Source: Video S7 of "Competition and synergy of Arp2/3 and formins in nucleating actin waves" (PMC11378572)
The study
The authors use TIRF microscopy, which lights only the thin layer of the cell next to the coverslip, to film actin regulators at the cortex of rat basophilic leukemia (RBL-2H3) mast cells, and perturb them with mutants and drugs.

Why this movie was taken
It tests a formin when actin is disturbed. One living cell was kept about 22 h in cytochalasin-D (2 µM), which blocks the barbed ends of actin filaments, and filmed without washing the drug out. Left panel: GFP-FMNL1-L1062D, a constitutively active formin mutant whose auto-inhibition is released. Right panel: LifeAct-mRuby, a reporter of F-actin, in the same cell. Both are in inverted greyscale, so darker means more signal. One frame per 3 s for 10 min; the clock (hh:mm:ss) counts time in drug. Scale bars 10 µm.

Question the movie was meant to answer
How do active FMNL1 and F-actin each behave over time and space at the cortex under this drug, and are the two related?

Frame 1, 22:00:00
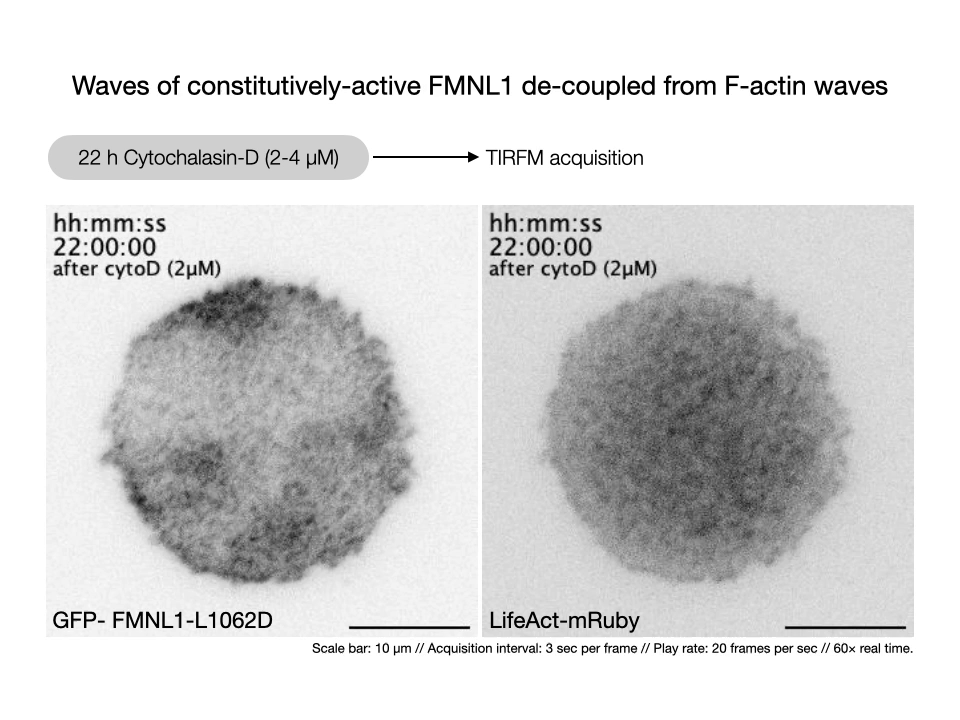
The basal cortex of this mast cell is a thin actin network under the plasma membrane, patterned by regulators that move between cytosol and membrane. FMNL1 is a formin: its FH2 domains hold filament barbed ends and add subunits, and it is normally folded shut until Rho-family GTPases such as Cdc42 open it at the membrane. The L1062D mutation releases that lock, so local activation should matter less for where it binds. In RBL cells, Cdc42, its partners and actin are known to form travelling cortical waves. Cytochalasin-D caps the barbed ends formins work on, so the experiment asks whether active FMNL1 can still organise itself when filament growth is impaired, and whether F-actin follows.

After 22 h in drug, the cell is still spread, about 25 µm across, with a ragged margin. Active FMNL1 is already unevenly recruited: it is concentrated in a crescent at one edge and in patches across the opposite half, with a depleted zone between. LifeAct shows no matching patches, only fine mottling that is denser toward the centre, which could partly reflect unbound reporter or closer membrane contact. Being open is therefore not enough to spread FMNL1 evenly; a patterned membrane cue probably places it. One frame cannot show whether these patches travel.

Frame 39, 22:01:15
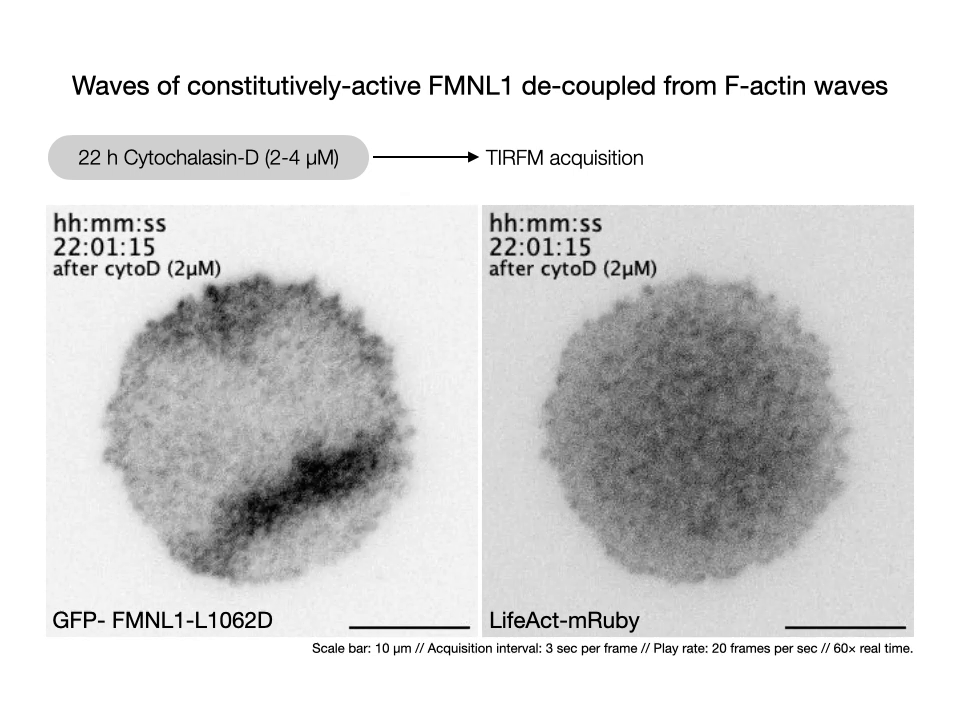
Active FMNL1 travels across the cortex as a wave, so the patches seen earlier were part of a moving pattern. By 22:00:24 FMNL1 lined much of the margin. It then gathered into a band that crossed the cell centre around 22:00:48 and is now a dense, sharper stripe nearing the opposite side, having moved at roughly 0.3 µm/s. The cortex behind it lost FMNL1 within tens of seconds. Near the margin where the wave started, FMNL1 is enriched again: from about 22:00:54 the stripe's outer end curled back along the edge, and by 22:01:03 it had detached as a separate patch. Whether this patch can launch a next cycle is open.

This looks like sequential binding and release of cytosolic FMNL1, as in an excitable medium, rather than one population sliding along. Release from auto-inhibition does not stop this cycling, so an upstream signal, perhaps Cdc42, probably sets the timing.

LifeAct keeps its mottling, with no band in step with FMNL1, so the stripe itself cannot be a change in membrane contact, which should alter both signals. Averaged over the cortex the stripe has crossed, LifeAct does rise, by only about 2%, after FMNL1 has peaked. This could be a small residual F-actin response or slight membrane movement; in antigen-stimulated RBL cells, membrane height oscillates with a lag behind cortical protein waves (PMC5762918). Either way, the formin wave needs no F-actin wave of matching strength.

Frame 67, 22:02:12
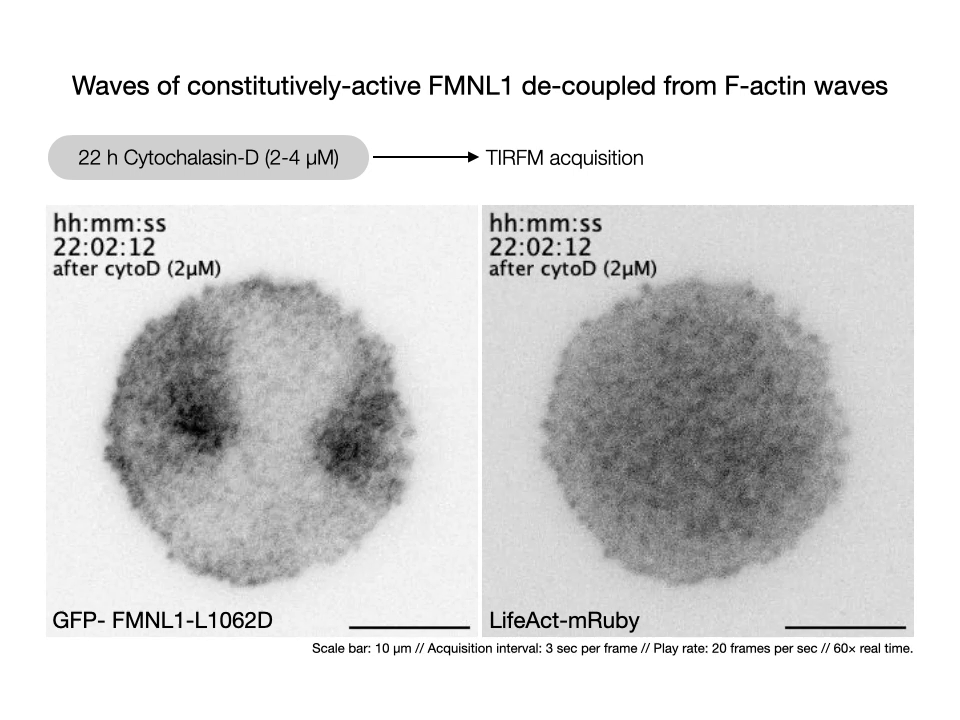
Active FMNL1 has gone from one travelling stripe to two separate fronts, as an excitable cortex would do when a wave breaks up at its boundary. The stripe broke up near the margin within about 10 s, and total recruitment fell until about 22:01:45. One remnant kept travelling along the edge, strengthened by 22:01:54, then turned inward at 0.2-0.3 µm/s. On the opposite side, a weaker zone followed the margin the other way and is now a dense patch moving in. The cortex between them is depleted.

The patches probably persist by triggering neighbouring cortex that has recovered, while recently used cortex stays refractory. The patch left near the margin where the first wave started faded to a thin rim without sending a wave inward, so a repeat in under a minute is not supported.

LifeAct keeps its mottling through this rerouting, apart from a rise of about 3% in cortex the fronts have just left, and the cell outline barely moves. So the route, like the rhythm, seems to be set without an F-actin wave of matching strength, probably by membrane signalling not tested here.

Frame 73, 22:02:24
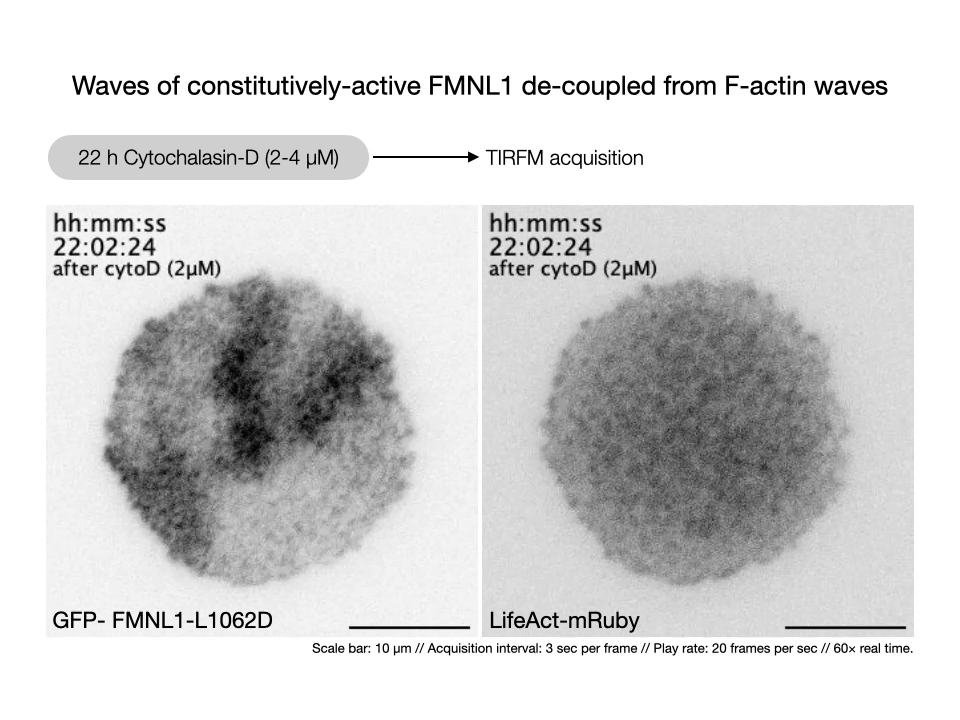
Active FMNL1 is now invading the depleted cortex from two sides, as expected if that cortex has recovered enough to be triggered again. One patch has sharpened into a stripe, its tip still near the cell centre, and advances at about 0.3 µm/s. The opposite patch has stretched into an oblique band that turns toward the same gap while the margin behind it clears. The gap has narrowed and is filling with FMNL1, but the two fronts have not fully merged. If each leaves refractory cortex behind it, they should extinguish on meeting.

The spot most enriched 12 s ago is already pale: FMNL1 stays above half its local peak for only about 13 s, which favours rapid binding and release. From about 22:02:15, a third zone grows from the margin behind the stripe and spreads along the edge and inward, probably a new trigger there.

LifeAct shows neither the stripe, the band nor the new zone, so this reorganisation still has no F-actin counterpart of the same form. The just-vacated cortex is only a few percent richer in LifeAct than the cortex still waiting, a faint trailing difference.

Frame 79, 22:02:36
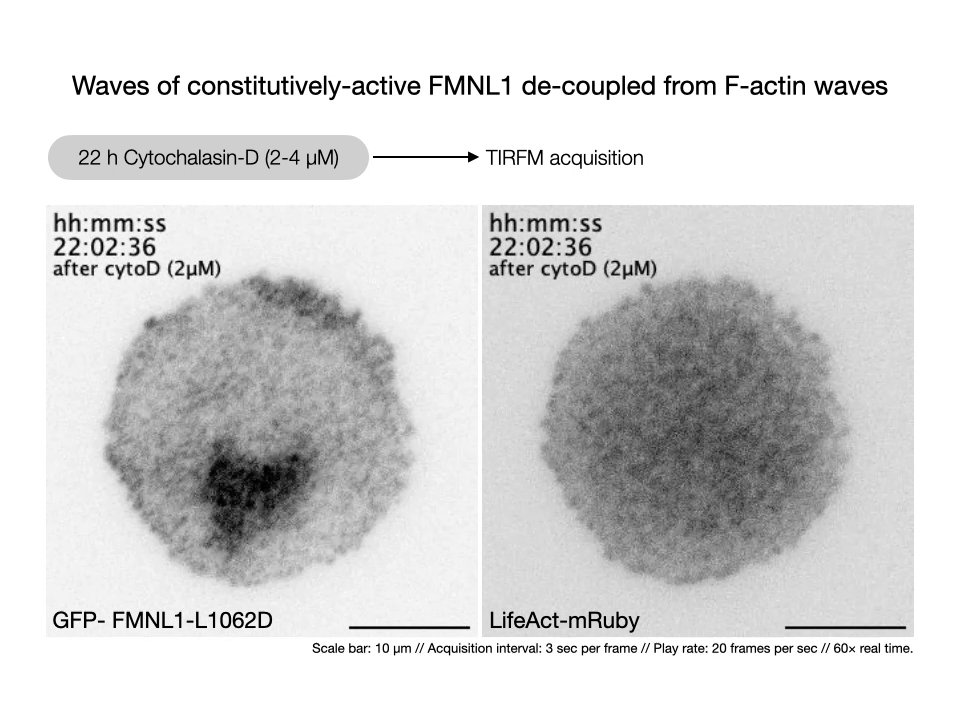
Active FMNL1's two fronts collided and mostly extinguished each other, as predicted if each leaves refractory cortex behind it. They filled the gap by about 22:02:27, and FMNL1 then left most of that half of the cell within about 6 s. It survived where cortex was still available. The inner end of the merged fronts continued into the depleted half at roughly 0.3 µm/s, joining by 22:02:30 with the third zone growing in from the margin. That margin then cleared, leaving one dense, notched patch about 9 µm across. The other survivor drew back to the margin, where a short arc remains enriched. Head-on annihilation has also been reported for cortical protein waves in RBL cells (PMC5762918).

The patch is among the densest FMNL1 so far, perhaps because two fronts converged or because FMNL1 released elsewhere enlarged the cytosolic pool; these frames cannot separate the two.

LifeAct shows no patch and no abrupt change at the collision; the cortex the fronts have left is only about 3-4% richer in LifeAct than rested cortex. FMNL1 fronts can therefore merge and vanish without a strong F-actin change, favouring refractoriness set by membrane signalling, although weak actin feedback is not excluded.

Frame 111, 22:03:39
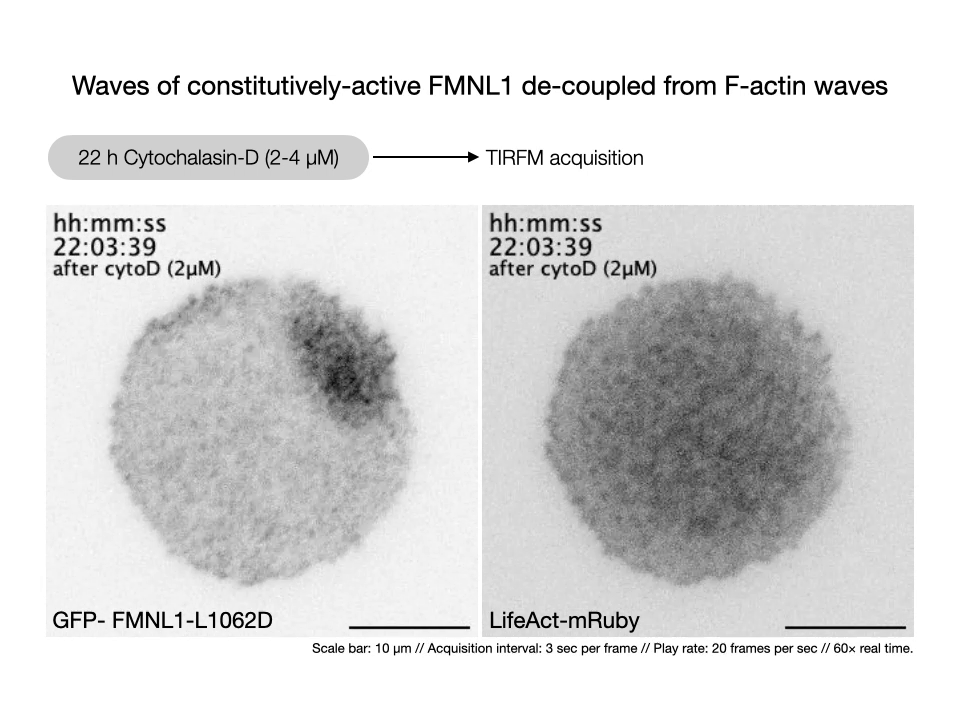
Active FMNL1 came close to dying out at the cortex, then re-ignited from one surviving front. The notched patch shrank and steered to the nearby margin by 22:02:57, leaving a fading remnant behind, while the older arc on the opposite side faded. The survivor then followed the edge at roughly 0.3 µm/s and weakened to a thin arc by 22:03:18. From 22:03:30 it turned inward, becoming a dense patch about 9 µm long by 22:03:39.

This patch overlaps margin that held the fading arc at 22:02:36, so that cortex can be triggered again within about a minute, as recovery from refractoriness would predict. During the lull most cytosolic FMNL1 should have been free, yet no front expanded. A larger pool alone therefore seems insufficient, and the cortex's own state probably limits recruitment. A separate faint arc across the top margin may be a second trigger.

LifeAct visibly follows neither the lull nor the resurgence; it rises by only about 2-3% where the shrinking patch and the survivor have passed. Near-extinction and recovery thus have no F-actin counterpart of comparable strength.

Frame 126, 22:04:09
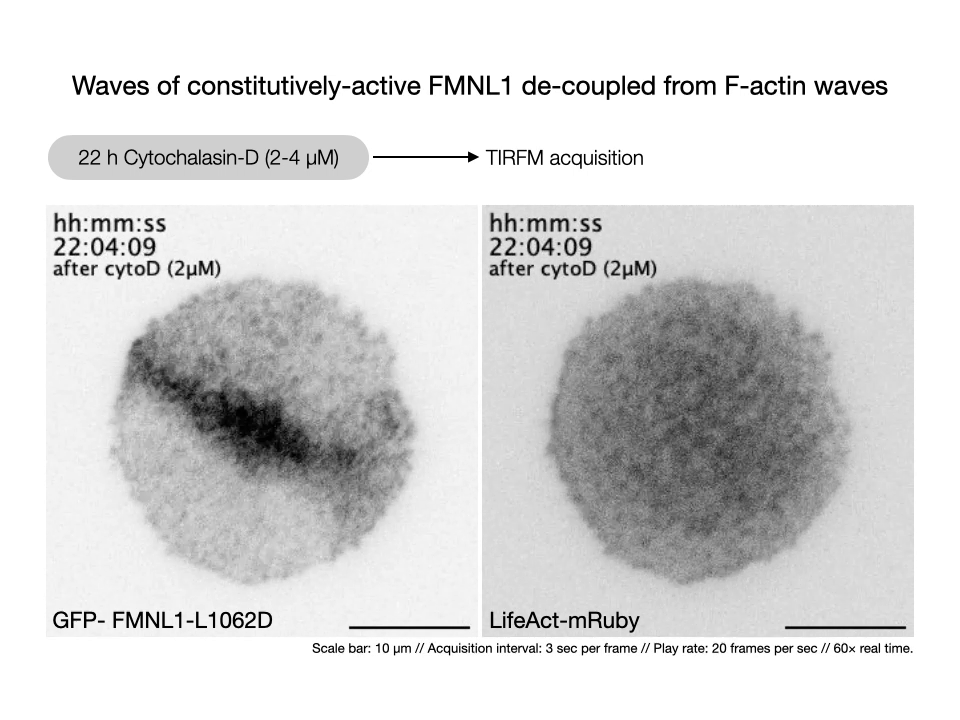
Active FMNL1 has rebuilt a wave spanning the cell from two sources. The faint arc I called a possible second trigger was real: it strengthened along the margin from 22:03:42 and by 22:03:48 had fused with the dense patch into one bent band. Unlike the earlier colliding fronts, these met side by side while both were entering recovered cortex, so they joined instead of extinguishing.

The bend then straightened. Its inner corner advanced at roughly 0.3 µm/s while the ends lagged, and the stripe reached the cell centre by 22:04:09. A concave front in an excitable medium is expected to speed up this way, because resting cortex in the corner is activated from both sides. Cortex behind has largely cleared, in keeping with brief FMNL1 binding. From 22:04:00, FMNL1 also accumulates at the margin beyond the stripe's lagging end, joins it and spreads along the edge, either a new trigger or the wave's extension.

LifeAct shows no stripe, but it is about 4-5% higher in the cortex the front has just crossed than in the cortex ahead. This step is far too weak and too late to be bleed-through of the formin signal, which would peak in the stripe itself. It could be a small residual F-actin response or a slight membrane movement trailing the wave.

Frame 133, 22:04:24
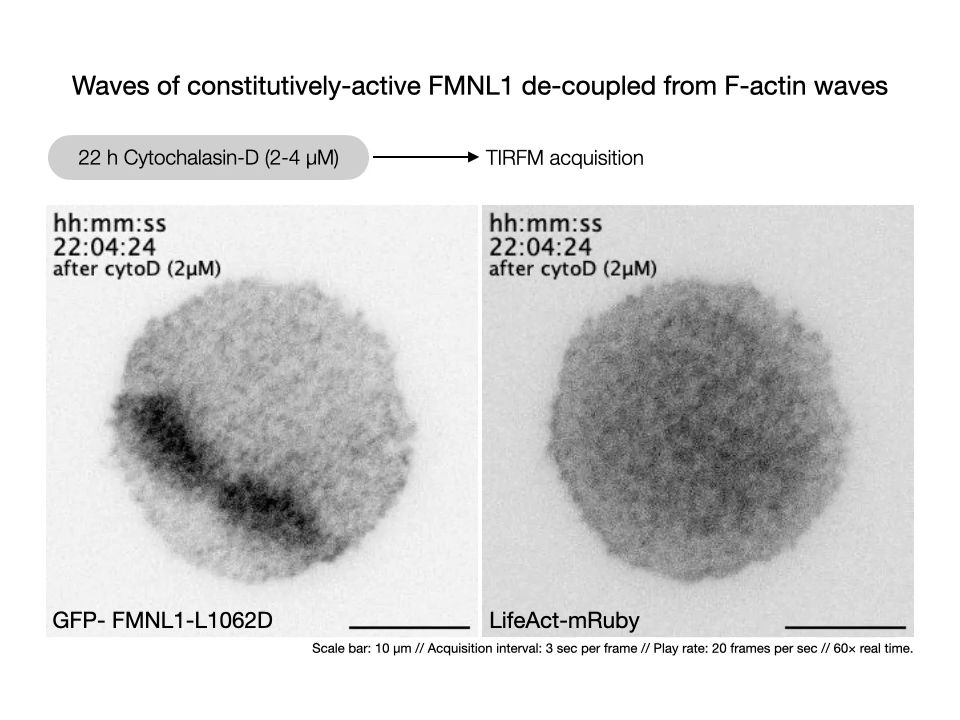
Active FMNL1's wave has swept past the cell centre toward the opposite margin while starting to divide into two segments. The front advanced about 5 µm in 15 s, again roughly 0.3 µm/s, and the cortex behind it has cleared. The band is about 4 µm deep at that speed, so each spot holds FMNL1 above half its peak for about 14 s, close to the earlier estimate of brief occupancy.

The accumulation along the margin beyond the lagging end did not launch a front of its own. It merged into the broadening end of the stripe and swept along the edge with it, so it was more likely the wave's extension than a new trigger.

From 22:04:15 a neck formed between two dense lobes, and by 22:04:24 recruitment there is weak. Because both neighbours stay dense, a general shortage of FMNL1 is an unlikely cause; that cortex is probably less excitable or less recovered.

LifeAct shows neither the band nor the neck, only its faint rise, here 2-3%, behind the front.

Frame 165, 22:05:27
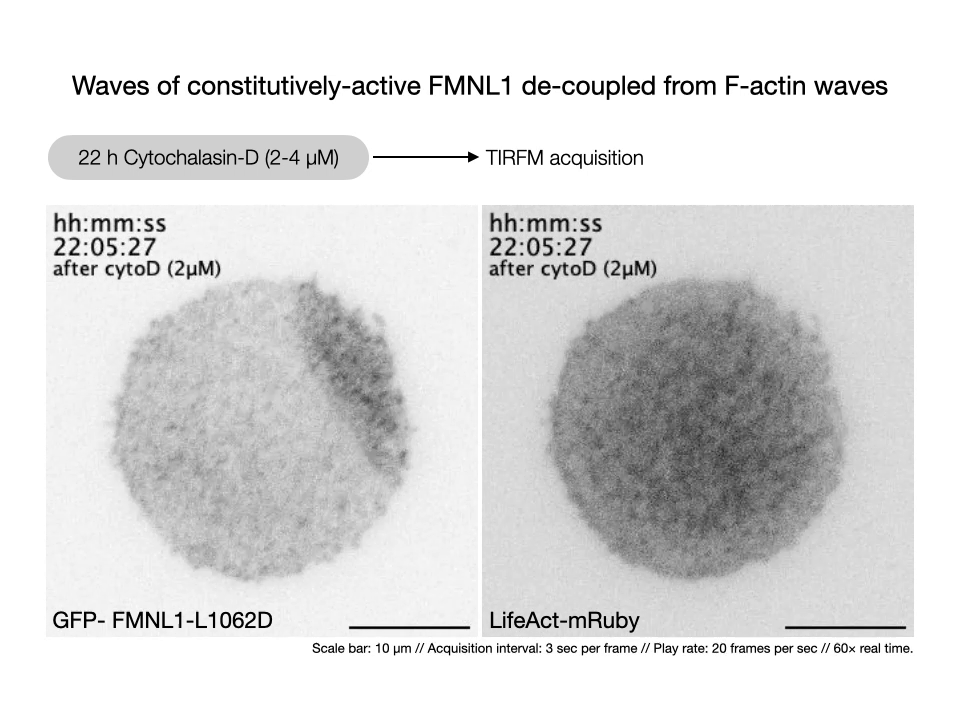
Active FMNL1 completed its sweep, vanished from the cortex, then started a new wave on the opposite side of the cell. The neck refilled by 22:04:33, making one continuous band, so I was wrong to expect a lasting division: that cortex was probably only delayed. At the margin the wave ran out of cortex to trigger, and FMNL1 was almost entirely released by 22:04:54.

No dense FMNL1 front survived the following 20 s or so. Unlike the earlier re-ignition, this wave therefore seems to start afresh. A small margin patch appears by about 22:05:12, on the side the last wave came from about 100 s earlier. Between 22:05:18 and 22:05:27 it grows to about 15-17 µm along the edge and 4-5 µm inward. Spread along the edge is faster than the usual 0.3 µm/s, so neighbouring cortex probably recovered together and fired nearly in step.

LifeAct rose by about 3% behind the last sweep and shows no visible change when FMNL1 re-ignites, so a strong F-actin wave does not seem needed to start one.

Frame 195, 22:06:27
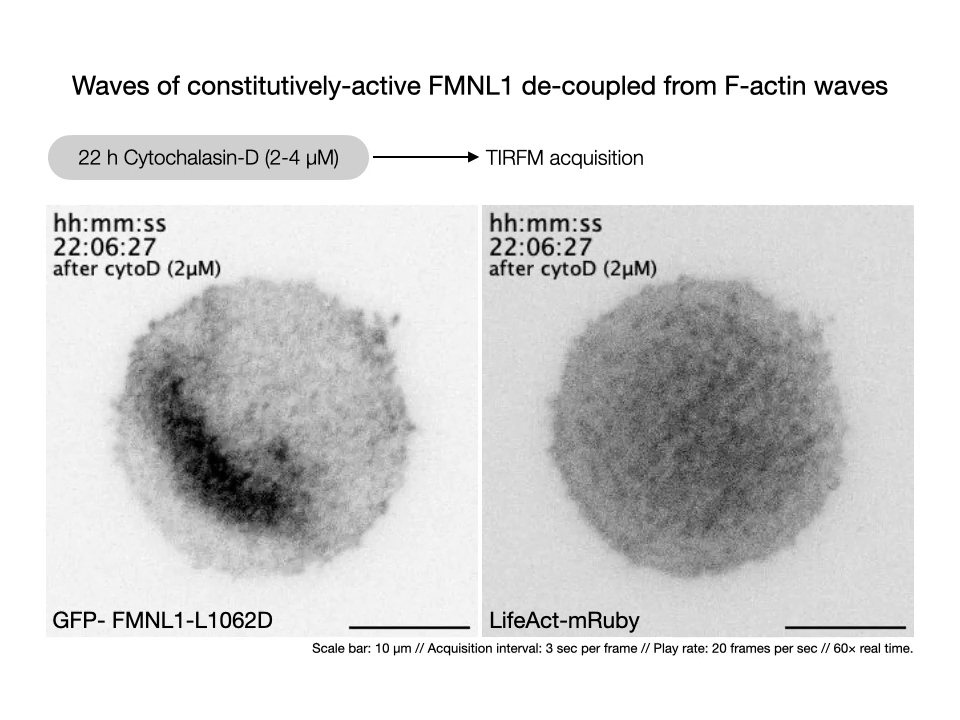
Active FMNL1 has carried the fresh margin wave most of the way across the cell, although only part of the initial crescent succeeded. By 22:05:48 the crescent had broken: its upper part moved inward as a dense patch, while its lower part stayed at the edge and faded over the next 10-20 s. Cortex that fires nearly in step is therefore not equally able to launch a front, perhaps because it recovered unevenly. That margin then fired again, weakly and briefly, at about 22:06:12, some 30-40 s after its first firing, so edge cortex can recover quickly, but no front grew from it.

From the surviving patch, FMNL1 recruitment spread sideways into a bowed band by 22:06:06, and the front averaged roughly 0.3 µm/s over the minute. Recruitment became much denser away from the margin, as expected if a front triggers rested cortex. The cortex behind has mostly cleared, apart from a small trailing spur. The wave crosses the centre nearly 2 min after the previous one, in a similar direction, which hints at a recovery-limited rhythm, though two passes cannot establish a period.

LifeAct shows no bowed band. Cortex the band has crossed is about 3% richer in LifeAct than the cortex ahead, so even dense active FMNL1 is followed by only a faint LifeAct change under cytochalasin-D.

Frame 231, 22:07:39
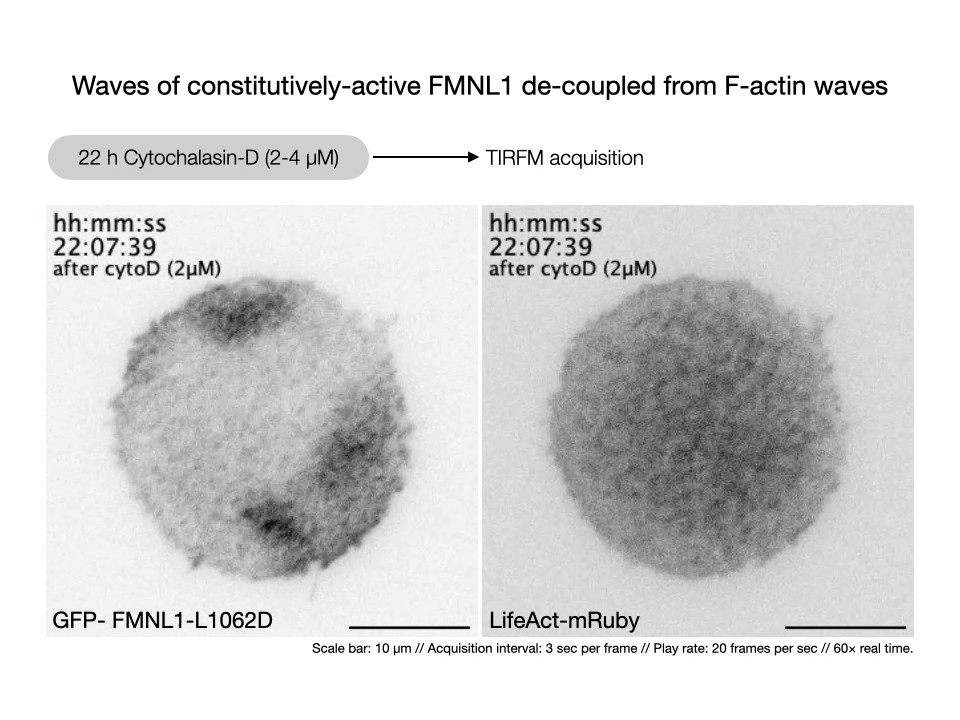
Active FMNL1 has ended one wave and is building the next from several places at the margin. The bowed band broke into diffuse patches by 22:06:39 and was mostly released by 22:06:51, as expected when a front runs out of excitable cortex. Meanwhile, an early patch on the opposite margin slid along the edge and died by about 22:07:09 without turning inward, probably because the cortex inside it was still recovering.

The next front did not start from silence. A weak remnant of the old band crept along the bottom margin from about 22:06:57 and, without a clear gap, became a dense patch by 22:07:15. It spread along the edge, then moved inward at roughly 0.2-0.3 µm/s, separating into two lobes as the margin behind thinned. By 22:07:39 a second patch, about 8 µm long, had appeared at the top margin, clear 24 s earlier, probably a separate trigger.

This ignition comes about 2 min after the last, supporting a recovery-limited rhythm with variable start sites. LifeAct stays mottled, matching neither front, and is only about 3% higher where FMNL1 has recently been.

